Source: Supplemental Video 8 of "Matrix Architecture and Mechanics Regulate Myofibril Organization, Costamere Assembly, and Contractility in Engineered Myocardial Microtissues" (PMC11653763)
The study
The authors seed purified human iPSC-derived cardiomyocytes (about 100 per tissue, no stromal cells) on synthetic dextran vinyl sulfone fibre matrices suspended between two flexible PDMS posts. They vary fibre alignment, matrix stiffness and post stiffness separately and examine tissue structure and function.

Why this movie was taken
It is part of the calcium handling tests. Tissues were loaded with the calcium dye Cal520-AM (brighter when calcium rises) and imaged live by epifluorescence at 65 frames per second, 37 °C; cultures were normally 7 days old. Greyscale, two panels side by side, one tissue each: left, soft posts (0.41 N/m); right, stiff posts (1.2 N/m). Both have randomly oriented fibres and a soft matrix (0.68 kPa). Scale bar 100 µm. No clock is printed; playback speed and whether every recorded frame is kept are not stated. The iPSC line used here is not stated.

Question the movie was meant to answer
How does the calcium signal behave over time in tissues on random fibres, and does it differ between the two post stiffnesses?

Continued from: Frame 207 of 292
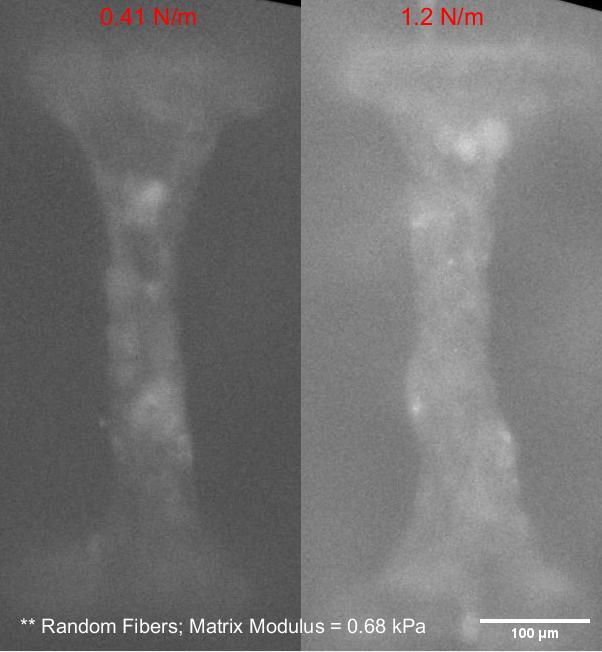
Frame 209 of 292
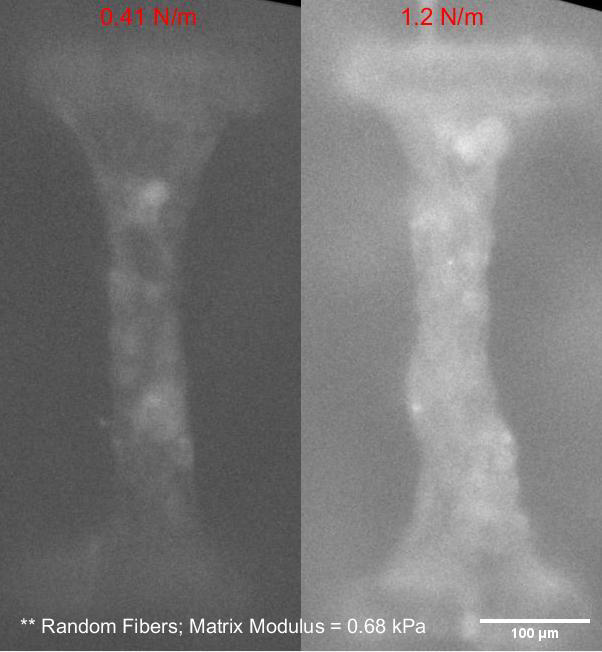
The stiff-post tissue fires its fourth beat. Cal520 rises modestly along its strip and into both flares at frame 208 and much further at frame 209, while the outline stays put because force has yet to build. The whole length again responds without a resolved wavefront. Rounded patches in the upper waist and above the lower flare now stand out from their neighbours, probably cells that are thicker, better loaded or releasing more calcium.

This onset comes about 67 frames after the third (1.03 s if every frame was kept), almost the same as the first interval of about 66. The early beat was therefore followed by a normal-length pause rather than a compensatory one. That favours a premature discharge that reset the pacemaker, or the pacemaker itself firing early once, over an unreset pacemaker due near frame 229. Three intervals remain too few to be sure.

The soft-post cells dim slightly as they keep clearing calcium, with their strip still displaced.

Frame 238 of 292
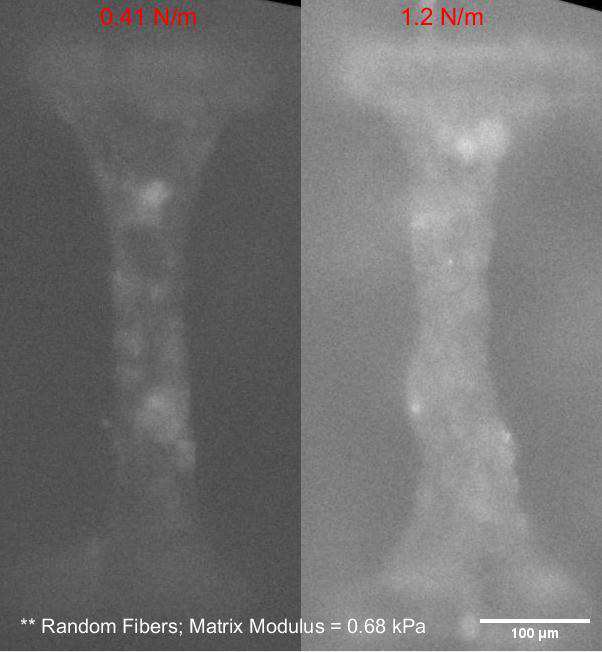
The stiff-post tissue carries its fourth beat through the calcium peak, contraction and most of relaxation. Cal520 is high along the strip and both flares at frames 214 to 221, then falls everywhere until it is much dimmer at frame 238. The transient again stays above half height for about 0.28 s, as in the first two beats, so the early beat left no lasting change. The small bright spot in the upper waist moves about 4 µm lengthwise, furthest near frames 219 to 224 as calcium leaves its plateau, and about 4.5 µm sideways, furthest near frame 229 while calcium is falling. Its lengthwise shift reverses first and its sideways shift by frame 238, so shortening probably ends before the bent strip finishes recoiling.

No extra beat appears near frame 229. That only weakly disfavours an unreset pacemaker, because cells about 0.3 s into a beat could still have been refractory.

The soft-post cells return close to resting calcium, and their mid-strip recoils its remaining 4 µm sideways by about frame 216 while the upper cluster moves less than 1 µm. They have not refired 48 frames after their fourth onset, as their rhythm predicts. All four soft-post transients are shorter, at about 0.24 s, but two tissues cannot show that the posts cause this.

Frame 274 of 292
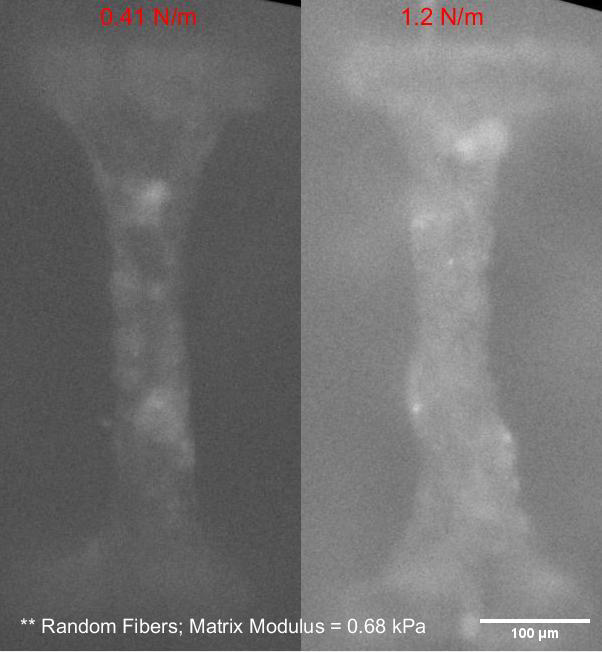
The soft-post tissue fires its fifth beat and carries it through most of calcium clearance. Its cells are at rest at frame 244, begin to brighten at frame 249, are bright throughout the strip and flares by frame 250, and dim to nearly resting Cal520 by frame 274. The strip shortens lengthwise and its middle bends sideways by about 6.6 µm, furthest near frame 263 while calcium is already falling, and has almost fully recoiled by frame 274. Cross-bridges therefore again outlast the calcium that activated them.

This onset comes 59 frames after the fourth, and all four cycles have lasted 59 to 59.5 frames, about 0.91 s if every frame was kept. Such steadiness fits a single dominant pacemaker site.

The stiff-post cells stay near resting calcium with little movement. They are due now, 66 frames after their last onset. Because of the early beat, their mean interval so far is also about 59 frames, so in rhythm the tissues differ visibly in regularity rather than mean rate, and one tissue each cannot attribute that to post stiffness.

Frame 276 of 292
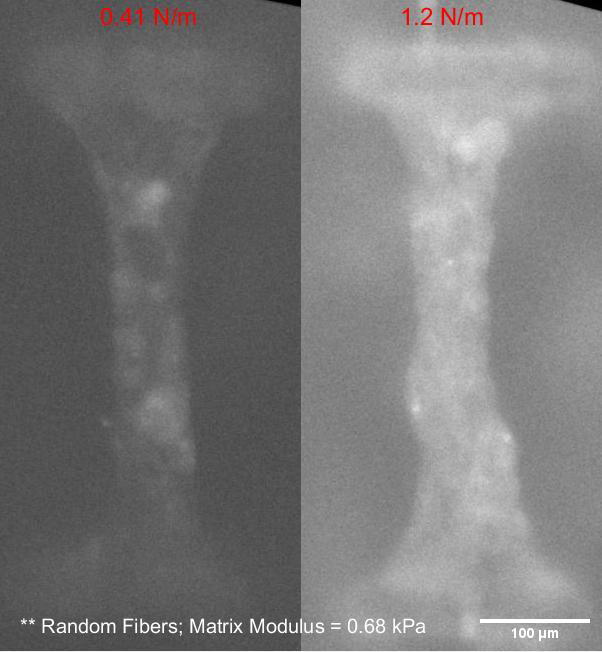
The stiff-post tissue fires its fifth beat, on schedule. Its cells release calcium together, with Cal520 rising along the whole strip and into both flares at frame 275 and further at frame 276, while stray light brightens the cell-free surroundings by roughly a third as much. No wavefront is resolved, and the outline has moved by no more than about 1 µm because cross-bridge force has yet to build. Patches along one edge of the upper waist and above the lower flare stand out again, so the uneven brightening recurs in much the same cells.

This onset comes about 67 frames after the fourth (1.03 s if every frame was kept). The intervals are now about 66, 44, 67 and 67 frames, so one early beat interrupted an otherwise steady rhythm. An unreset pacemaker would next be due near frame 295, so firing now strengthens the case that the early beat reset the pacemaker or came from it.

The soft-post cells stay near resting calcium. Mean intervals remain close, about 61 frames here against 59.

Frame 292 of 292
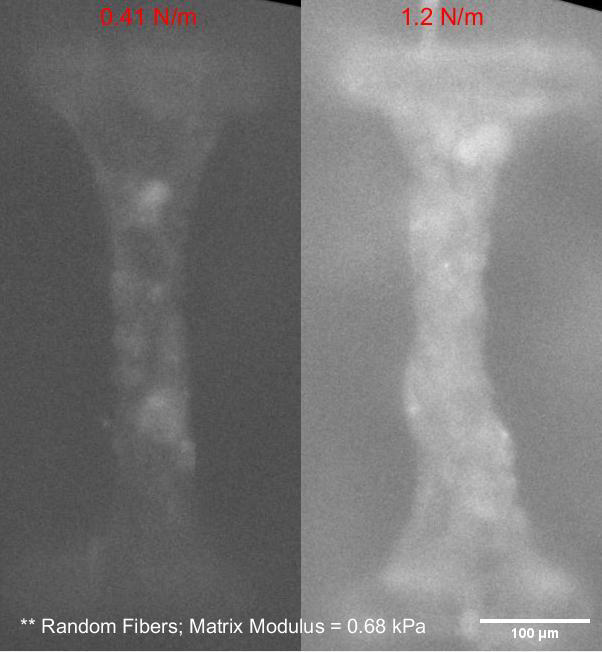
The stiff-post tissue carries its fifth beat through the calcium peak and into early clearance, and the recording ends before it relaxes. Cal520 rises further along the strip and both flares after frame 276, is highest near frames 281 to 287, and is falling throughout by frame 292. Sarcoplasmic reticulum release probably outpaces removal first, then SERCA and the sodium-calcium exchanger take over. The small bright spot in the upper waist moves obliquely by about 5 µm and is still displaced at the end, so contraction again lags calcium.

The soft-post cells stay near resting calcium without refiring, as expected 43 frames after their last onset.

Across five beats each, both tissues activate as a whole on random fibres, with a fast rise and slower fall. The soft-post rhythm is very steady, while the stiff-post rhythm has one early beat. The stiff-post transient also takes longer to peak (about ten frames against five) and stays above half height about 18% longer, at 0.28 against 0.24 s, in the beats seen to completion. The difference between these two tissues is consistent, but with one tissue per condition it cannot be assigned to post stiffness.

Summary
Each strip of about 100 human iPSC-derived cardiomyocytes beats, apparently spontaneously. Excitation probably spreads through gap junctions and triggers sarcoplasmic reticulum calcium release; cross-bridges then pull on the fibres and posts, while SERCA and the sodium-calcium exchanger clear calcium. Cal520 reports only the calcium step; the rest is inferred from motion and general cardiomyocyte biology.

Times assume that every recorded frame was kept (292 frames, 4.5 s). The soft-post tissue fires near 0.2, 1.1, 2.0, 2.9 and 3.8 s, every 59 to 59.5 frames (0.91 s). The stiff-post tissue fires near 0.5, 1.5, 2.2, 3.2 and 4.2 s, so its intervals are about 1.02, 0.68, 1.03 and 1.03 s. In every beat, calcium rises along the whole strip within a few frames, with no resolved wavefront, and falls more slowly. After the upstroke each strip shortens lengthwise and its middle bends sideways (about 6.5 µm on soft posts, 3 to 5 µm on stiff ones), recoiling after calcium has largely fallen. The stiff-post tissue's last beat is still relaxing when the movie ends.

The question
The movie answers this partly. Cells on random fibres produce repeated, strip-wide calcium transients with a fast rise and slower fall in both tissues (soft posts: frames 13–30, 131–140 and 190–207; stiff posts: 31–55, 141–163 and 208–238). Coordination is equally tight, and mean intervals are similar (about 59 against 61 frames).

The transients differ in shape. In the soft-post tissue calcium peaks about five frames after onset and stays above half height for 0.24 s; in the stiff-post tissue it creeps up for about ten frames and stays above half height for 0.27 to 0.29 s. This holds in every beat that can be compared, including the early one, so rate does not explain it. With one tissue each it cannot be assigned to the posts. In the paper's companion movie on aligned fibres it is the soft-post tissue that has the slower-peaking, slightly longer transient, so the difference may reflect variation between tissues or dye loading. In other human iPSC-derived cardiomyocytes a stiffer substrate sped calcium decay (PMC9676373), although that is not post stiffness. Stray light and a non-ratiometric dye prevent comparison of amplitudes.

The stiff-post tissue also fires one early beat (frame 141). The stiff-post tissue in the companion brightfield movie on random fibres beats regularly, so irregularity is not general to this condition.

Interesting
1. The early beat is slightly smaller (about 5%) and shorter (about 15 ms) than the beat before, and a normal-length pause follows. A premature discharge may have reset the pacemaker, or the pacemaker itself fired early. The shortening argues against a cut in that panel. I am confident of the timing, but not of the cause. Longer recordings of many tissues, voltage dye and timed extra stimuli would test it.

2. The upper flare's outer edge over the post moves about 4.5 to 5 µm per beat on soft posts and about 1.8 µm on stiff ones. Multiplied by post stiffness, both suggest a peak force near 2 µN, so the two tissues may pull about equally hard. The edges are blurred and only one end was clear, so this is a rough guess; tracking both posts in brightfield would settle it.

3. The strips bend sideways in the same way each beat, with the soft-post upper cluster moving only about 2 µm. Random fibres or off-centre anchorage could make pull uneven. The motion is clear, its cause uncertain. Tracking fibres, comparing aligned fibres and staining sarcomeres would separate these.

4. A darker oval in the soft-post tissue brightens in proportion to its neighbours, so it is probably a thin spot or gap under their glow, not a silent cell. The upper bright cluster gains as much light as its neighbours on top of a steady excess, which fits heavily loaded or damaged cells among active ones. Confocal imaging with membrane, troponin and viability stains would test both.

